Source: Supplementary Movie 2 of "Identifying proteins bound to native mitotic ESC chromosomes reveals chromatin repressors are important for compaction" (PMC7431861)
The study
The authors isolate unfixed chromosomes from metaphase-arrested mouse embryonic stem cells (ESCs) by flow cytometry, catalogue the associated proteins by mass spectrometry, and test how selected chromatin proteins relate to mitotic chromosome structure. Live imaging of tagged proteins is used alongside the proteomics.

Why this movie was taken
To follow the methyl-CpG-binding protein Mecp2 in living, cycling ESCs. The cells are a mouse ESC line expressing a Mecp2-eGFP fusion protein, grown on gelatin in ESC medium and incubated with SiR-DNA. Left panel: Mecp2-eGFP (green). Right panel: SiR-DNA, a live DNA dye (grey), same field. Confocal microscope, 63x oil objective, 37 °C, 5% CO2; according to the methods, single focal planes were extracted from z-stacks and lightly blurred to reduce noise. The printed clock runs from 00:00:00 to 01:02:00 over 125 frames, which is about 30 s per frame if read as h:min:s; the methods state 90 s between stacks, so the interval is uncertain. No scale bar is visible in the frames supplied.

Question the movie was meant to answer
Where is Mecp2 relative to the DNA over time, in interphase cells and in any cells that divide?

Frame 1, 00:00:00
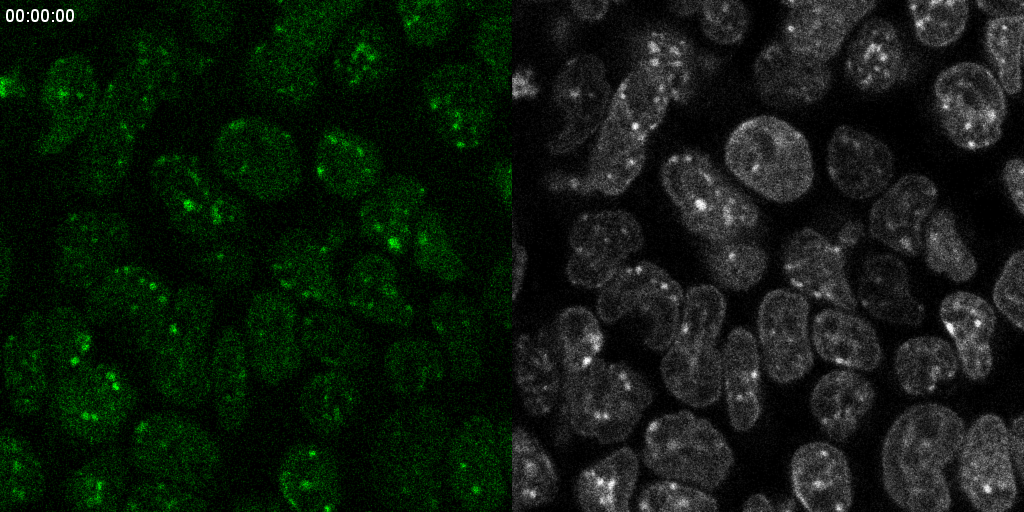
These are mouse ESCs, fast-cycling cells packed into a colony, and the film follows how Mecp2 is distributed on their chromatin. Mecp2 binds methylated CpGs. In mouse cells these are concentrated in the major satellite repeats beside the centromeres, and these repeats from several chromosomes cluster into chromocentres, compact heterochromatin that also takes up DNA dyes strongly. Many chromatin proteins leave DNA as chromosomes condense in mitosis, so the test is whether Mecp2-eGFP stays on the chromosomes of any cell that divides, and whether it keeps its pericentromeric focus.

At the start, nearly every cell in this plane looks to be in interphase: the nuclei are smooth-edged, with darker, DNA-poor regions that are probably nucleoli. The likely exception is cut by the left edge, where a dense DNA clump has blunt, arm-like projections, no smooth outline and an intense Mecp2 patch, so it is probably a set of mitotic chromosomes. Elsewhere Mecp2 is nuclear, with a faint nucleoplasmic pool and brighter foci, and in many nuclei these match SiR-DNA-dense spots, as expected for chromocentres. Focus number and brightness vary between cells, through differences in expression or in which chromocentres this single plane cuts. Some nuclei with clear Mecp2 foci stain weakly for DNA, which probably reflects uneven dye uptake or efflux, so SiR-DNA brightness is a poor guide to DNA content between cells.

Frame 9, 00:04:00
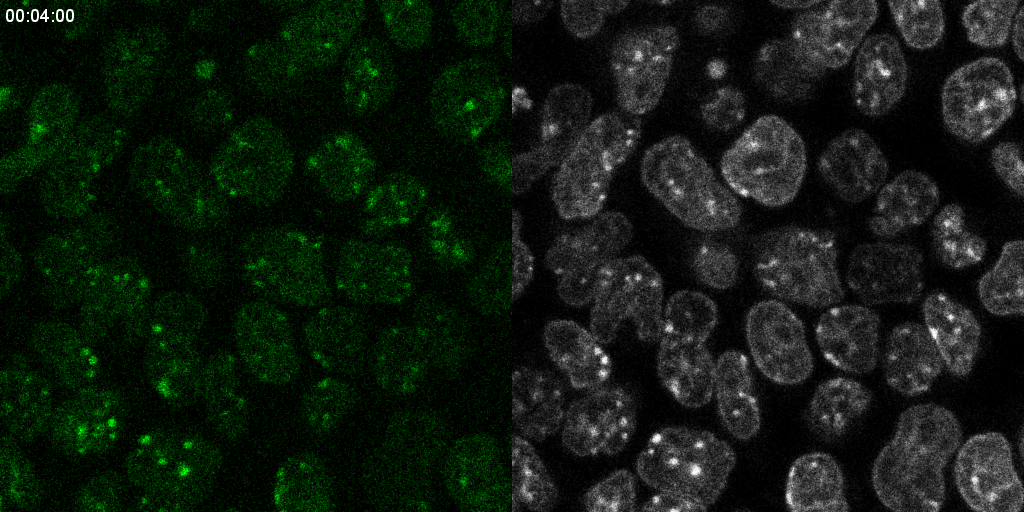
The interphase cells keep their Mecp2 on heterochromatin while their nuclei shift, turn and bend among their neighbours, probably pushed by cell movement and cytoskeletal forces in the crowded colony. In one large nucleus low in the field, several strong Mecp2 foci appear over the interval, and SiR-DNA-dense spots appear with them at matching positions. Because both signals rise together, chromocentres have probably rotated or drifted into the plane; new Mecp2 recruitment alone would not brighten the DNA. Elsewhere, a prominent paired focus fades in both channels, the converse case.

The dense clump at the left edge keeps its arm-like projections and never shows a smooth nuclear outline, which supports condensed mitotic chromosomes. Its brightest Mecp2 lies in one compact patch, with much weaker signal on the projecting arms, as pericentromeric binding would give, though the field edge hides the rest and so the exact stage.

No cell fully in view forms a metaphase plate or separates chromosomes. One small nucleus toward the right has become lobed and coarsely clumped, with Mecp2 on the clumps; early condensation, dying or simply a new section through it are all possible. A small compact DNA body that also carries Mecp2-eGFP has come into view near the top, perhaps an apoptotic fragment or the tip of a nucleus, with a second small nucleus just below it.

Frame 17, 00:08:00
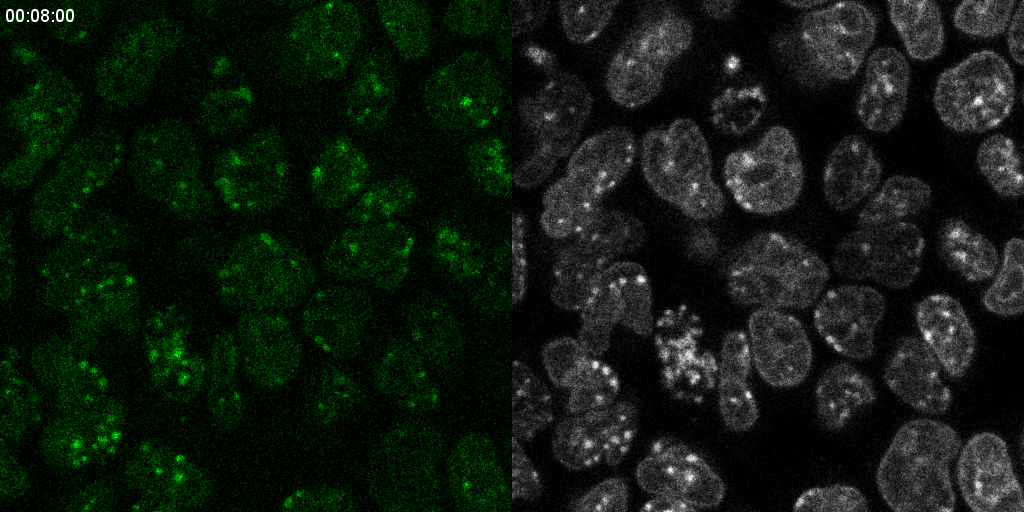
A cell in the lower left-centre of the colony enters mitosis, and Mecp2 stays on its chromosomes. Its nucleus still has a smooth outline at 06:00, turns grainy by 06:30, and by 07:30 has become separate DNA clumps with no clear boundary. By 08:00 these are denser and more crowded centrally, which fits prophase passing into prometaphase. The envelope, itself unlabelled, has probably broken down, letting spindle microtubules gather the chromosomes. If stacks were 90 s apart, the true times are about threefold longer.

Mecp2-eGFP forms many bright foci on the condensing DNA, so it is retained at least this far. The numerous small DNA-dense dots are probably pericentromeres of individual chromosomes as chromocentres come apart. Compaction and plane changes could brighten Mecp2 without new binding.

Near the top, a small nucleus shows a clumpy, hollow ring of DNA carrying Mecp2; prophase is likely, but unproven. The lobed nucleus on the right has become smoother, which weakens my suggestion of early condensation or dying there.

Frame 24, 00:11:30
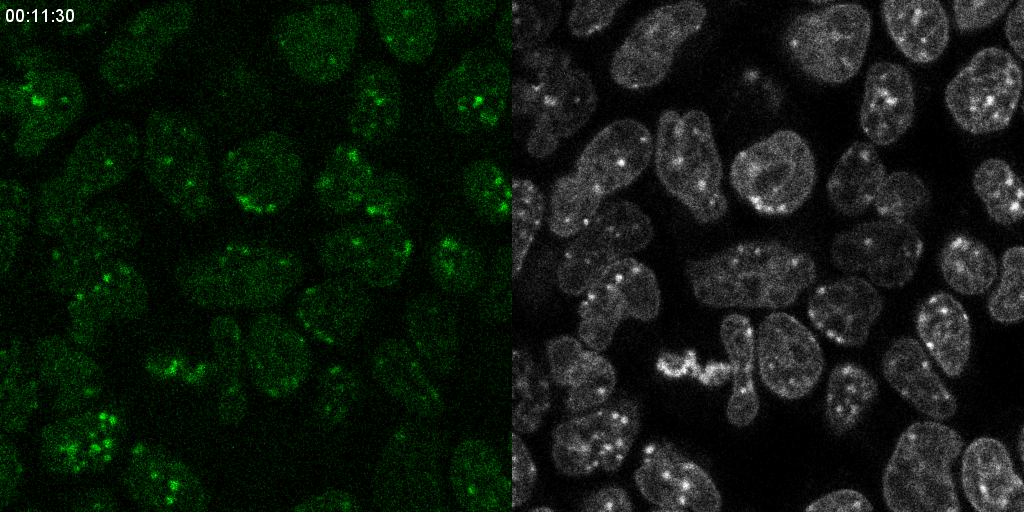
The dividing cell gathers its chromosomes toward the spindle equator, carrying Mecp2 with them. The separate clumps draw together quickly, becoming a compact, diagonal two-lobed band by 09:00; afterwards the band mainly shortens, tilts and reshapes into the wavy bar at 11:30. Spindle microtubules and motors probably drive this congression, so the cell seems to be in prometaphase, approaching metaphase. The lobes look separate at 10:30 and 11:00 but do not move steadily apart and are linked again at 11:30, so anaphase is unlikely; an irregular or ring-shaped plate cut by one plane fits better.

Mecp2-eGFP follows the DNA throughout, its many foci now crowded into a few patches, probably because pericentromeres lie closer than this image resolves. No obvious cytoplasmic pool appears, which argues against wholesale release, but Mecp2 per unit DNA drifts down by about a quarter, so partial loss or a change of section is possible.

Near the top, the ring-like nucleus thickens into a rim of dense DNA threads by 08:30–09:00, with Mecp2 strongest along one stretch, which makes late prophase much more likely. By 09:30 the rim has collapsed into a small ragged clump, and the DNA then leaves the plane by 11:00, so envelope breakdown there is probable but not followed. Interphase cells keep Mecp2 on DNA-dense foci while some nuclei change shape.

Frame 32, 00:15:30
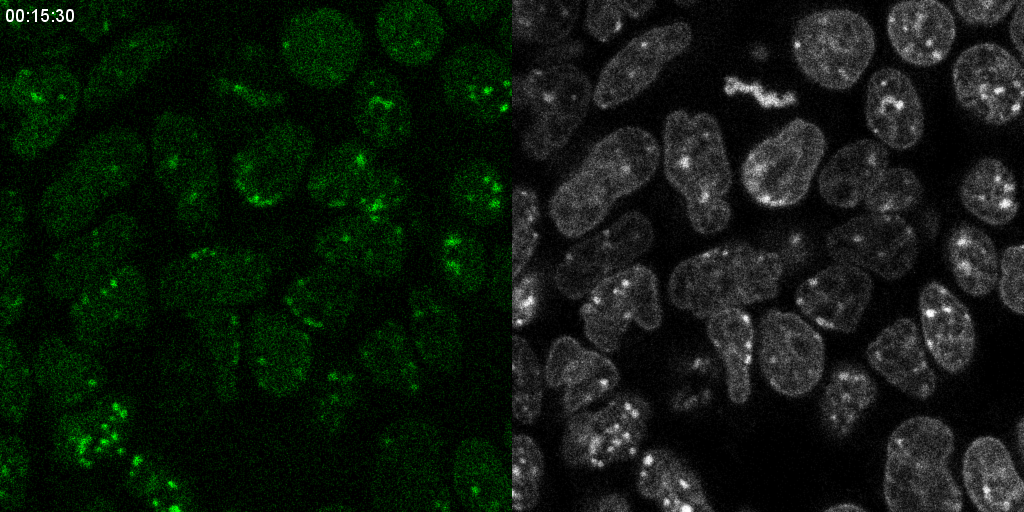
The first dividing cell probably enters anaphase, while a second reaches a metaphase-like arrangement. In the first, the chromosomes stay as a ragged bar until 14:30 and shorten to a compact block by 15:00. At 15:30 two faint DNA groups lie on either side of the former bar, the arrangement expected once separase cuts cohesin and spindle forces pull sister chromatids apart. Both groups are dim, so they are probably mostly outside this plane, and a tilted, sinking plate remains possible. Mecp2-eGFP is not clearly resolved on them, which is weak evidence for its release because the DNA signal falls too. On the intact bar, however, Mecp2 per unit DNA had already fallen to nearly 60% of its value at 08:00, although other nuclei held steady. Some Mecp2 may have left, or this section may pass through arms more than pericentromeres.

Near the top, condensed DNA returns to the plane at 12:00 as a small clump, lies in two lobes around 13:30 and becomes a slender, wavy plate by 15:00. This fits the late prophase seen there, if it is the same cell. Mecp2 lines this plate with uneven brighter stretches, so it remains on aligned chromosomes, within a very faint cytoplasmic haze that suggests a small unbound pool. Interphase cells keep their Mecp2 foci at chromocentres.

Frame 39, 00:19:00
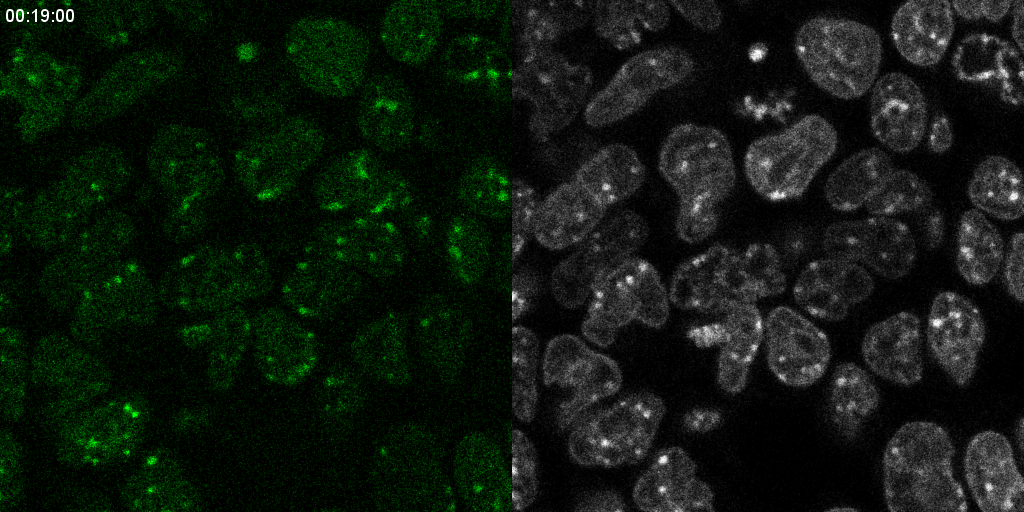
The first dividing cell has passed through anaphase, which settles my doubt about a tilted, sinking plate. Its two DNA groups move apart, more than doubling their spacing by 19:00, and each becomes a compact clump, so the cell is probably in late anaphase or early telophase. Mecp2-eGFP is clear on the brighter daughter set and faint on the dimmer one. The weak signal at 15:30 was therefore probably a focal effect, and Mecp2 appears to travel with the segregating chromosomes.

At the upper right, a third cell enters mitosis. Its speckled nucleus turns grainy around 16:00 and by 18:00–19:00 holds coarse DNA threads around a dark interior, as in late prophase. Mecp2 stays in bright patches on these threads.

The second cell's plate is intact until 17:30. At 18:00 its in-plane DNA drops by nearly half in one step, and the remaining mass shortens and grows ragged projections, while its Mecp2 becomes faint. Anaphase with one set left in the plane would do this; so would a plate slipping out of focus, and no paired sets are visible to decide. A compact, Mecp2-positive DNA body beside it is round and stays separate, perhaps an apoptotic fragment or unaligned chromosomes.

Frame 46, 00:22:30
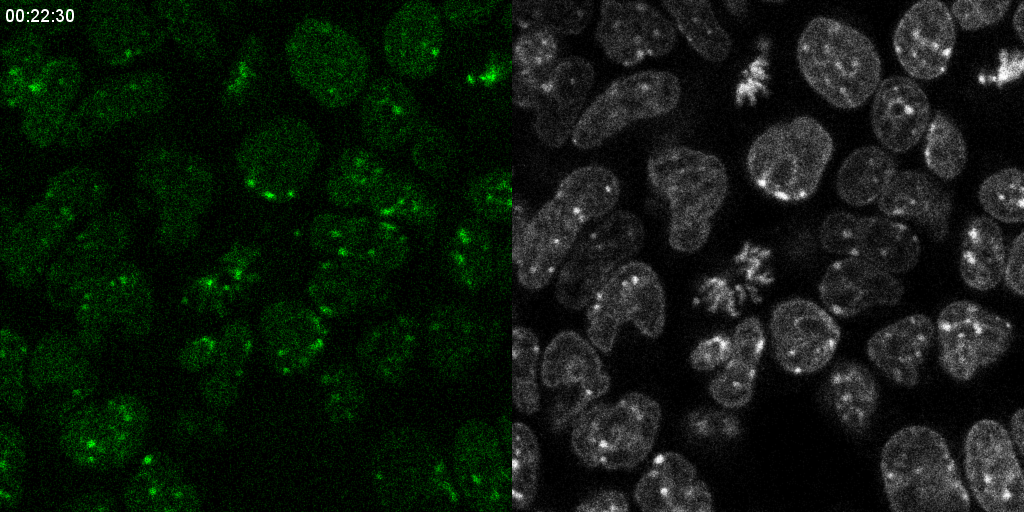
A fourth cell, just above the first cell's daughters, goes from late prophase into prometaphase. Its nucleus was already grainy at 19:00; the boundary dissolves by 21:00, and by 21:30 the chromosomes are scattered dots. They then draw through a ring-like array into two finger-like clusters by 22:30. Envelope breakdown and spindle capture probably drive this fast phase. Mecp2-eGFP stays as foci on these chromosomes and looks brighter as they gather; because the signal per unit DNA barely changes, crowding explains this without new binding.

The third cell's threads collapse into a dense, bar-like mass by 22:30, its Mecp2 merging into intense patches. The second cell's chromosomes return fully to the plane at 22:00–22:30, as a mass only about two-thirds as long as its plate. Its DNA arms fan out mainly from one face while Mecp2 lies nearer the opposite face. This one-sided arrangement fits an anaphase set, centromeres leading toward a pole and arms trailing, better than a whole plate, though no sister is in view. Either way Mecp2 keeps its pericentromeric bias, and its earlier fading was largely focal.

The first cell's daughters have stopped separating. The upper one becomes rounder and smoother and keeps Mecp2 foci, probably entering telophase.

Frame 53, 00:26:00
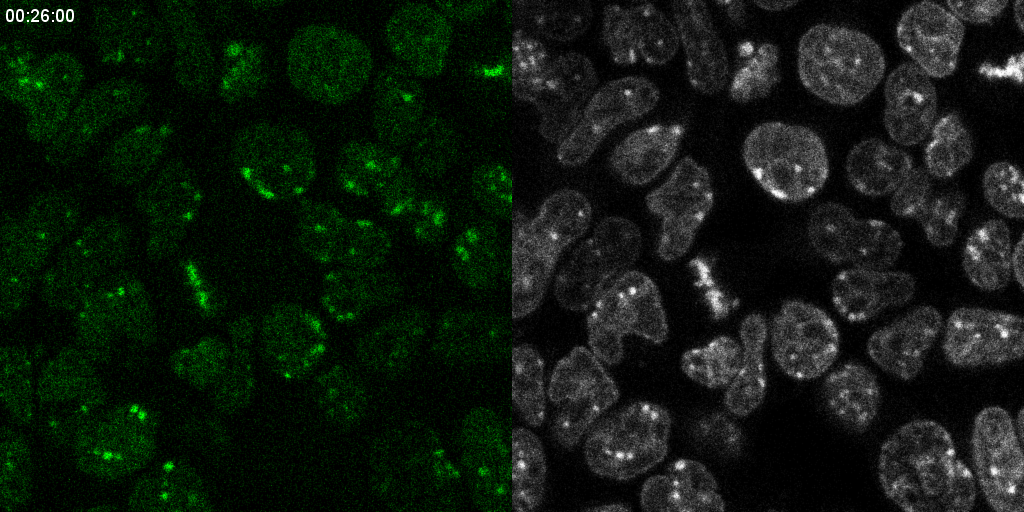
The fourth cell completes congression, and Mecp2 is carried into its metaphase plate. Its two chromosome clusters narrow into a bar by 23:30, which swings round and is compact from about 25:00, probably as spindle microtubules align the chromosomes while the spindle turns. By 26:00 Mecp2-eGFP forms a line along the plate about a fifth narrower than the DNA. This fits enrichment at pericentromeres held at the equator, with arms extending outward and carrying less. The third cell's chromosomes likewise settle into a thin plate with intense Mecp2 along it.

The second cell's mass is slender until 24:30, then broadens steadily from 25:00 while its DNA density falls by about a third, becoming a smoother, nucleus-like body with Mecp2 still strongest along one margin. This is decondensation rather than a plate turning face-on, so the cell has probably already passed anaphase, most likely near 18:00 when its DNA halved; the first cell took a similar time from separation to swelling. Its sister probably lies outside the plane.

The first cell's upper daughter nucleus enlarges and its DNA becomes less uniformly dense, supporting telophase decondensation. Its Mecp2 is now more diffuse with weaker foci, perhaps because the chromatin has expanded, although a focal shift could contribute.

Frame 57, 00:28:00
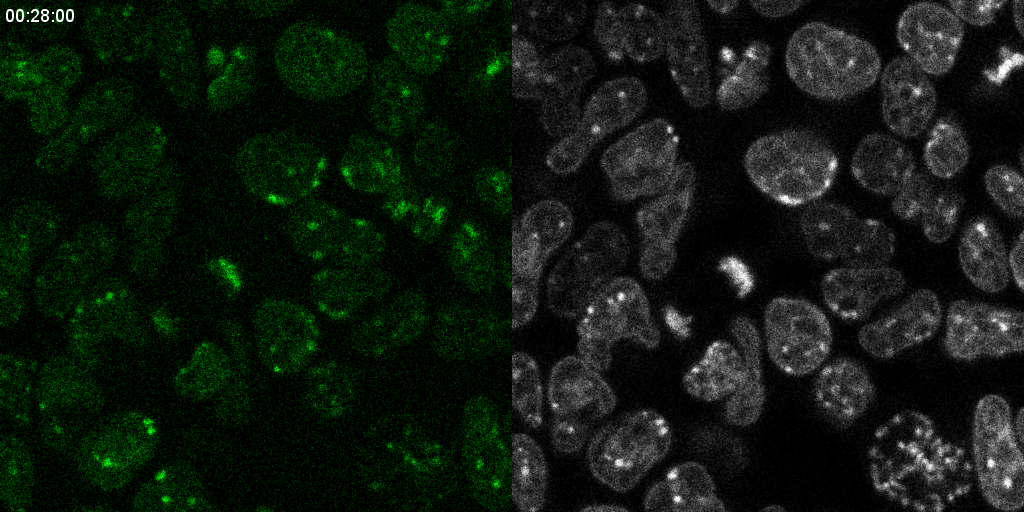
The fourth cell enters anaphase abruptly. Its plate is still one bar at 26:30, splits into two ragged masses at 27:00 and is two well-separated, compact sets by 28:00. This switch-like step fits separase cleaving cohesin once all kinetochores are attached, with spindle forces then pulling the sisters apart. Mecp2-eGFP travels with both sets, clear on the brighter one and fainter on the dimmer, so a second division shows it segregating with the chromosomes. From envelope breakdown near 21:00 to anaphase is only 6 minutes by the clock, but about 18 at 90 s per stack, more plausible for mammalian cells.

A fifth cell, low at the right, moves from probable late prophase into prometaphase. Its threads lose their smooth boundary and become scattered dots by 28:00, with dim Mecp2 foci among them.

The third cell's Mecp2-positive plate tilts but stays undivided. The second cell's mass stays broad and low in density, with a line of Mecp2 along one margin, so telophase remains the best reading although its sister is still unseen.

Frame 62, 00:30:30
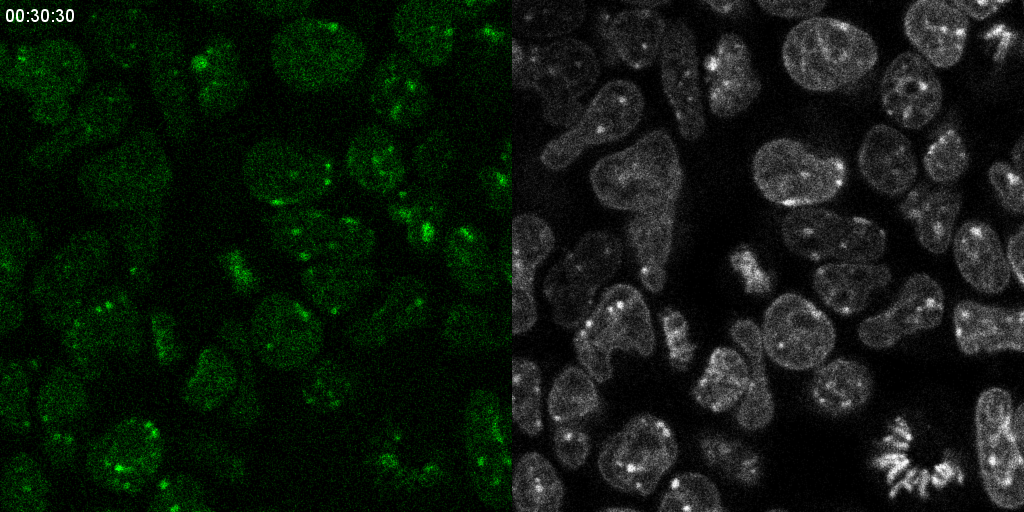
The fifth cell draws its chromosomes into a prometaphase rosette, with Mecp2 toward the inner side. The scattered chromosomes gather within about a minute by the clock, forming a crescent by 29:00 that opens into a clean horseshoe by 30:30. Individual arms point outward around a DNA-free centre, probably occupied by the unlabelled spindle, with microtubules holding the kinetochores inward while arms are pushed out. Mecp2-eGFP foci lie mostly along the inner edge, and Mecp2 per unit DNA falls severalfold from there to the arm tips. Mouse chromosomes are telocentric, with the centromere near one end, so this is the clearest sign yet that Mecp2 is concentrated at pericentromeres rather than coating whole arms evenly.

The fourth cell's sister sets move further apart until 29:30 and broaden, probably in late anaphase. Mecp2 is now evident on both, so its earlier weakness on the dimmer set was probably focal.

The third cell probably enters anaphase. Its plate drops out of the plane at 29:00 and DNA returns as a splayed mass that moves away from the old plate position, shrinking by 30:30 to a smaller cluster with an arm trailing behind it and Mecp2 bright at the leading end. This polarity is that of a set being pulled by its centromeres, although no sister is in view. The second cell's mass becomes more nucleus-like, as expected of mitotic exit.

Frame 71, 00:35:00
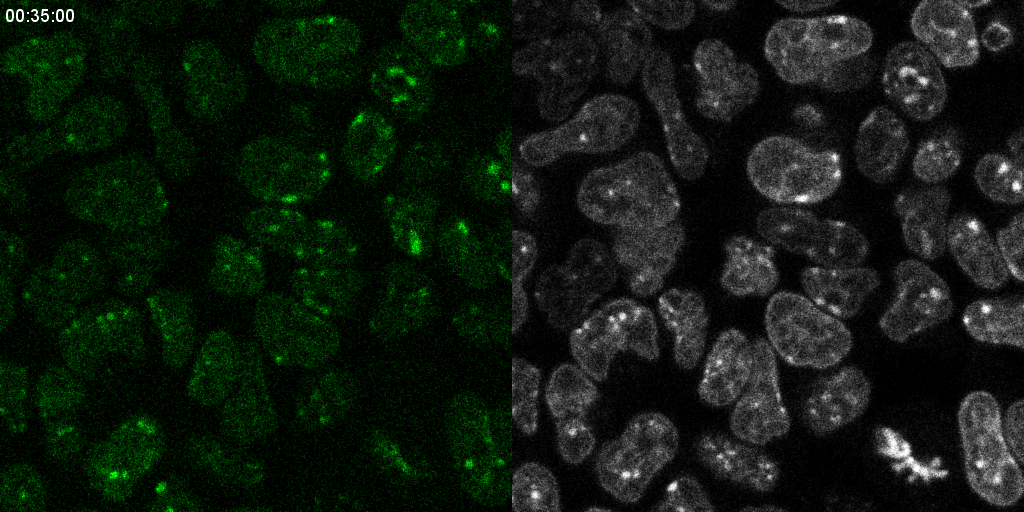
The fourth cell leaves mitosis and rebuilds two daughter nuclei, keeping Mecp2 on their chromatin throughout. Its compact sister sets stop separating, then swell and round up from about 32:00, becoming granular, lower-density nuclei by 35:00. This fits telophase decondensation, probably as condensin activity falls and envelopes reform. Mecp2-eGFP spreads with the expanding chromatin into a dimmer nuclear signal with weak foci, repeating the pattern in the first cell's upper daughter. Mecp2 per unit DNA hardly changes while the chromatin first swells, so dilution, not loss, explains the dimming.

The fifth cell's rosette thins to a few chromosomes by 33:00, then returns as a compact, plate-like bar at 34:00 with arms still projecting at 35:00. Mecp2 fades and returns with the DNA, so this is probably a turning spindle passing through the plane as congression proceeds, not release and rebinding. Mecp2 now forms a line along the bar.

The third cell's compact set, with Mecp2 massed at one side, turns directly into a small hollow DNA ring at 33:00–33:30, half dense and half ring in the first of these frames. This is most likely a daughter nucleus reforming in telophase, and it keeps a bright Mecp2 patch on its rim; no sister is visible.

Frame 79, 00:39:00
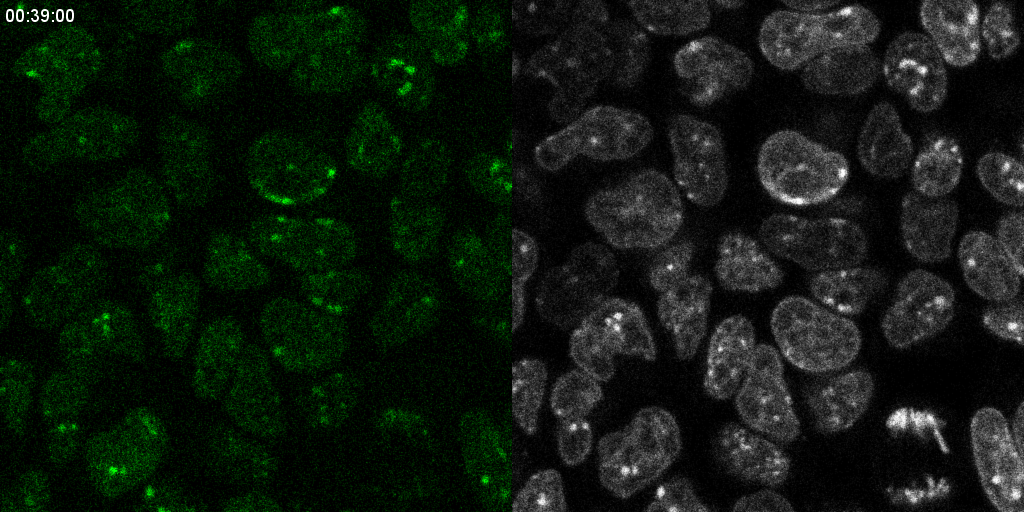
The fifth cell finishes aligning its chromosomes and enters anaphase. Its uneven bar straightens into a thin, edge-on metaphase plate by 36:30 and holds until 37:30. By 38:30 it has opened into a ring of chromosome arms around a DNA-poor gap, and by 39:00 two sets are fully apart. Anaphase probably began near 38:00, with sister arms still bridging the edges at 38:30. One long arm trails from the upper set toward the midzone, as expected when spindle microtubules pull telocentric chromosomes poleward by their centromeres.

Mecp2-eGFP forms a line along the plate about a fifth narrower than the DNA, weakens as the sisters part, then appears as a faint arc near the upper set's pole-facing side. This fits pericentromeric enrichment. The lower set carries a weak but real Mecp2 signal, about twice the level in the cytoplasm between the sets; it is also dimmer in DNA and near the field edge, so focus could account for much of the difference.

The third cell's small DNA ring fades, and a larger, granular nucleus occupies the same place by 39:00, with a Mecp2 patch on a dense streak of DNA throughout. This favours mitotic exit, although its sister remains unseen. Interphase cells keep Mecp2 at chromocentres.

